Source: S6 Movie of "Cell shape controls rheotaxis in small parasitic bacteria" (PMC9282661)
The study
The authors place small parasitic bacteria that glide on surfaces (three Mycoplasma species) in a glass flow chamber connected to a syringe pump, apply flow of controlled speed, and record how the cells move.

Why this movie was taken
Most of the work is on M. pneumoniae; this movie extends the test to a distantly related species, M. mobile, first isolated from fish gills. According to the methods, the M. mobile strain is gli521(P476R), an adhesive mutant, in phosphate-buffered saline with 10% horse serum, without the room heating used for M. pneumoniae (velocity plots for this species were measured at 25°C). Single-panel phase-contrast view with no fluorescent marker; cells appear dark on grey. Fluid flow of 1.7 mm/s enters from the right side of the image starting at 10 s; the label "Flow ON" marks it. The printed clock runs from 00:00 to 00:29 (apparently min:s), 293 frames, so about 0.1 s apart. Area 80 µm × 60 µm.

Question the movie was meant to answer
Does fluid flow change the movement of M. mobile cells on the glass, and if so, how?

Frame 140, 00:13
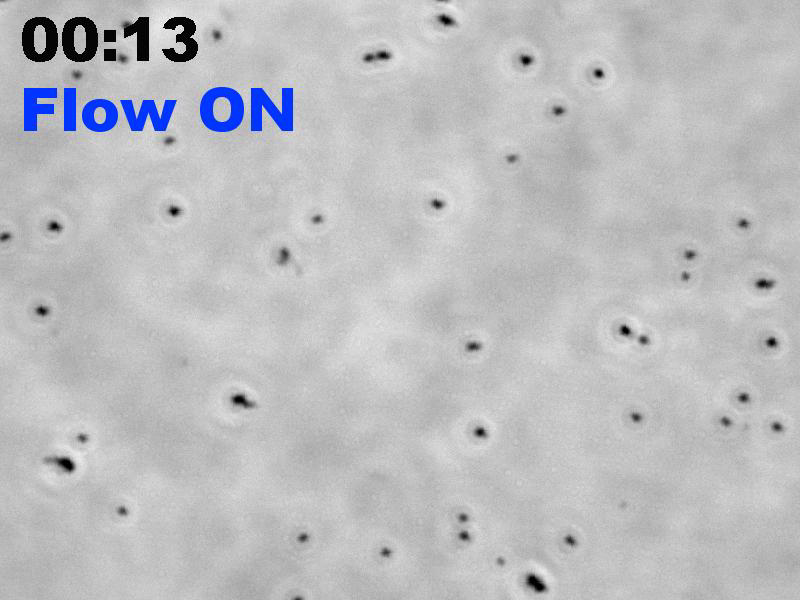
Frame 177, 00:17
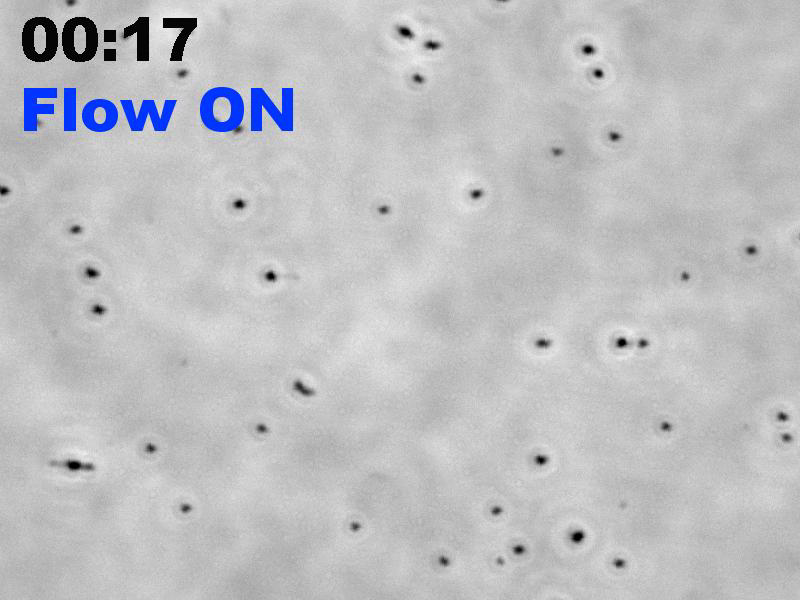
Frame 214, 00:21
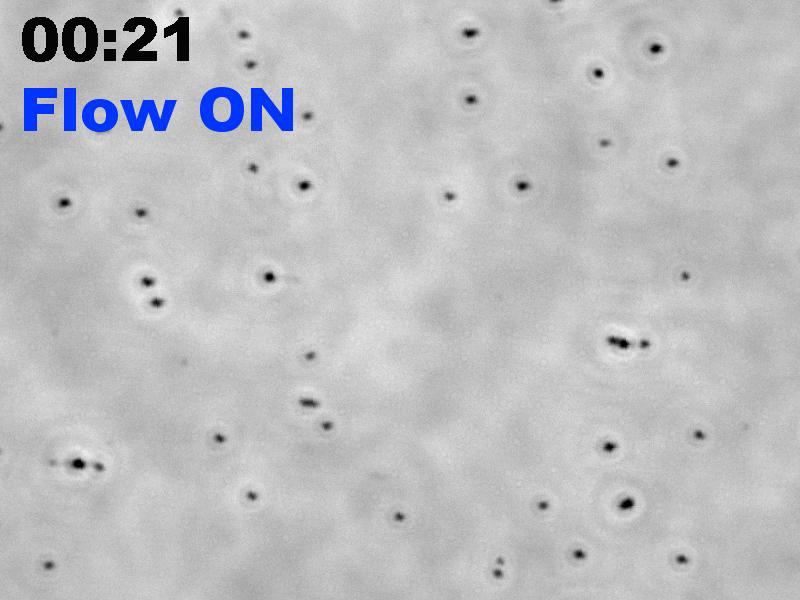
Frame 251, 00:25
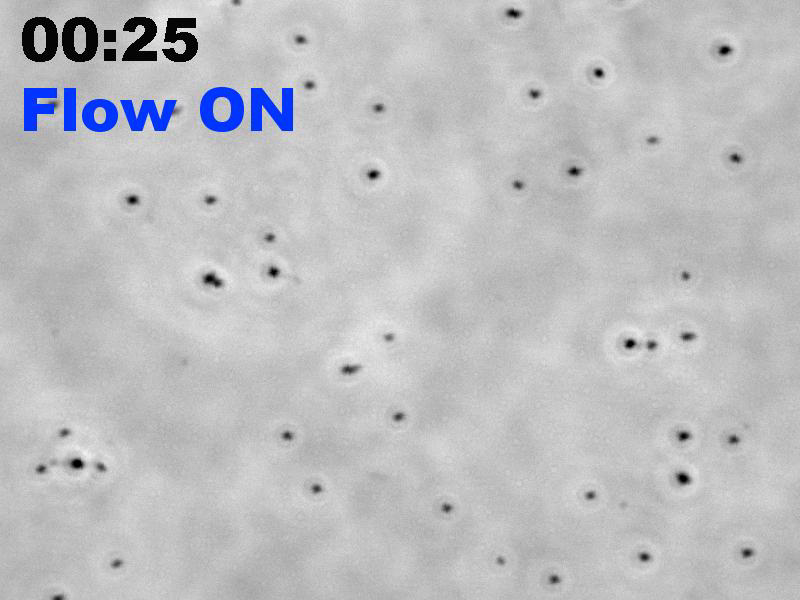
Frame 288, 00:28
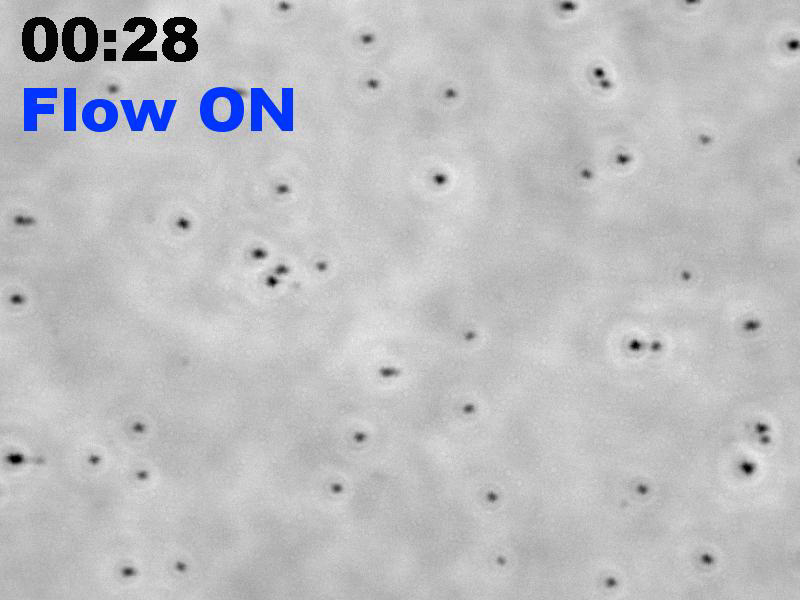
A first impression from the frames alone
Climb, stall and flip of a tethered body are roughly symmetric about its pre-flow anchor spot. The notes report the flip but not its geometry. On the contact sheets the body sat at one spot before flow (about frames 26-68). Under flow it crept upstream until about frame 184, then held within a few tenths of a micrometre for about 7-8 s, tail trailing downstream. Between frames 259 and 267 it flipped. Its held position lay roughly 3 µm upstream of the old spot and its new position roughly 3 µm downstream. This fits a tether of nearly fixed length: the motors climb until it is taut, stall against tether plus drag, lose grip, and drag swings the body round the anchor. If so, a passive thread holds a cell whose legs have completely let go, and the plateau is a natural stall-force assay. A climber reached the tail just before the flip, so contact may have triggered it.

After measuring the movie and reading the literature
Tail-anchored bacterium snaps downstream as neighbour breaks free
In one event, a clump of gliding bacteria stuck to the glass by its tail end was held upstream against flow behind a smaller stalled cell, and then swung over its tail anchor to the downstream side within about a tenth of a second, in the same interval in which the smaller cell began to glide freely.

What limits this comes first. There is one full flip, in the only M. mobile movie. The cause was not tested: there is no force, dye or ligand experiment, and my automatic search of other movies missed the known flip, so it says nothing.

In this movie most cells turn upstream when flow starts; 39 of 53 tracks move at a median of 1.65 µm/s. A large dark body near the left edge behaves differently. Before flow its tail end sticks, the tail lengthens, and the body stops across-stream of the stuck end. Under flow it swings to the upstream side.

The mirror geometry is real, with a different pivot. The held position and the final downstream position have their midpoint at x=44.5 px, and the tail knob measured earlier lies at 46-48 px, so the body sits about 3.3 µm either side of a point at the tail, not of its old spot. The tether is not of fixed length. Body-to-knob distance ranges from 1.6 to 2.7 µm, the knob itself shifts, and after the flip the body creeps another micrometre. The tight hold lasts about 4 s.

Frame 260 shows the body half-exposed on both sides while neighbouring cells are undisturbed. A crossing within about one frame points to drag, not gliding.

The still frames hid a second cell. A small cell emerges from the upstream side of the clump, slows with a time constant of 3.1 s, and stands about 2 µm ahead of the stalled body. In the interval of the flip it starts moving, and within about half a second it glides at 1.6 µm/s. I infer a thin link carrying load. Which failed first, link or the body's own grip, is unresolved. The body slipped back 0.27 µm before the flip while the leader stood still, and it had earlier stretched its tail with no leader ahead; both favour its own grip. A third cell reached the tail knob in the last half second and may have contributed. With several cells and two compliant links the plateau is not a clean stall-force assay.

Two related bodies share the field: one snaps 1.8 µm and rests with its tail upstream; a leader-and-body pair creeps about 1.2 µm upstream and never flips, even when another cell passes it.

In the parts read, the source paper reports weathervane pivoting about the front organelle but not this event (Figure 5). Stretching and abrupt detachment of M. mobile under load is known (PMC4937208). A closer-sounding paper on pivoting could not be opened. I score it a new case of a known kind.

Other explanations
(a) The first reader's version: the body's own motors climb to a taut tether, stall, then let go, and the leader is freed by the same failure. FOR: tail stretched without leader or flow at frames 40-70; body back-slips 0.27 µm before the flip while the leader stays. AGAINST: it leaves the leader's slow stall unexplained unless the two are linked. Probability as immediate cause 0.35.
(b) Contact of a climbing cell with the tail knob as trigger. FOR: overlap at about frames 254-259 coincides with the back-slip. AGAINST: a passing cell touched the comparison pair at frames 205-230 without a flip; n=1 each. Probability as contributing cause 0.25 (may combine with either).
(c) Leader stall and body flip coincide by chance. AGAINST: the leader moves in the same 0.1-s interval after seconds of standstill. Probability 0.08.
(d) Splice, stage or focus artefact: a small step at 247-249 is one, but not frame 260, where neighbours move smoothly. Probability 0.02.
(e) Loss of one object and arrival of another: same brightness and y, tail mirrors. Probability 0.03.
(f) The plateau as a single-cell stall-force assay: not supported; several cells and two compliant links share an unknown load.

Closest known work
PMC9282661 (source, opened): weathervane rotation round the front organelle under flow. Same: passive drag pivot. Differs: here the anchor is near the tail end.
PMC4937208 (opened by passages; nearest opened result on force): M. mobile pulled with tweezers elongates and detaches abruptly in steps. Same: stretching and abrupt release under load in this species. Differs: starved cells and a bead, no flow, tail anchor or second cell.
Nakane & Miyata 2012, PMC3256606, on pivoting of detergent-elongated M. mobile: could not be opened, title only; it could reduce the novelty further.
PMC8498583, PMC6787227, PMC12802323: openings only.
Left as new relative to what I opened: one tail-anchored mirror flip under flow, coincident with release of a stalled neighbouring cell. Six searches found none, within titles and abstracts of the open collection.

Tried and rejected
Rigid, fixed-length tether: rejected (body-knob distance 1.6-2.7 µm; post-flip creep of 1 µm; circle fit puts the anchor 0.7 µm off the tail line). Old body spot as pivot: rejected. Splice or stage jump at the flip: rejected. Automatic flip search: missed the known flip, discarded. Fits at frames 150-165 swap body and leader, and at 240-248 the tail fit is disturbed by focus: excluded from tail claims. Body pixels are saturated to 0, limiting cell counting by darkness, so whether the body is one large cell or a clump is open. First crops of comparison bodies used wrong coordinates, replaced by checks. The second body's snap is corrected here from 1.7 to 1.8 µm.

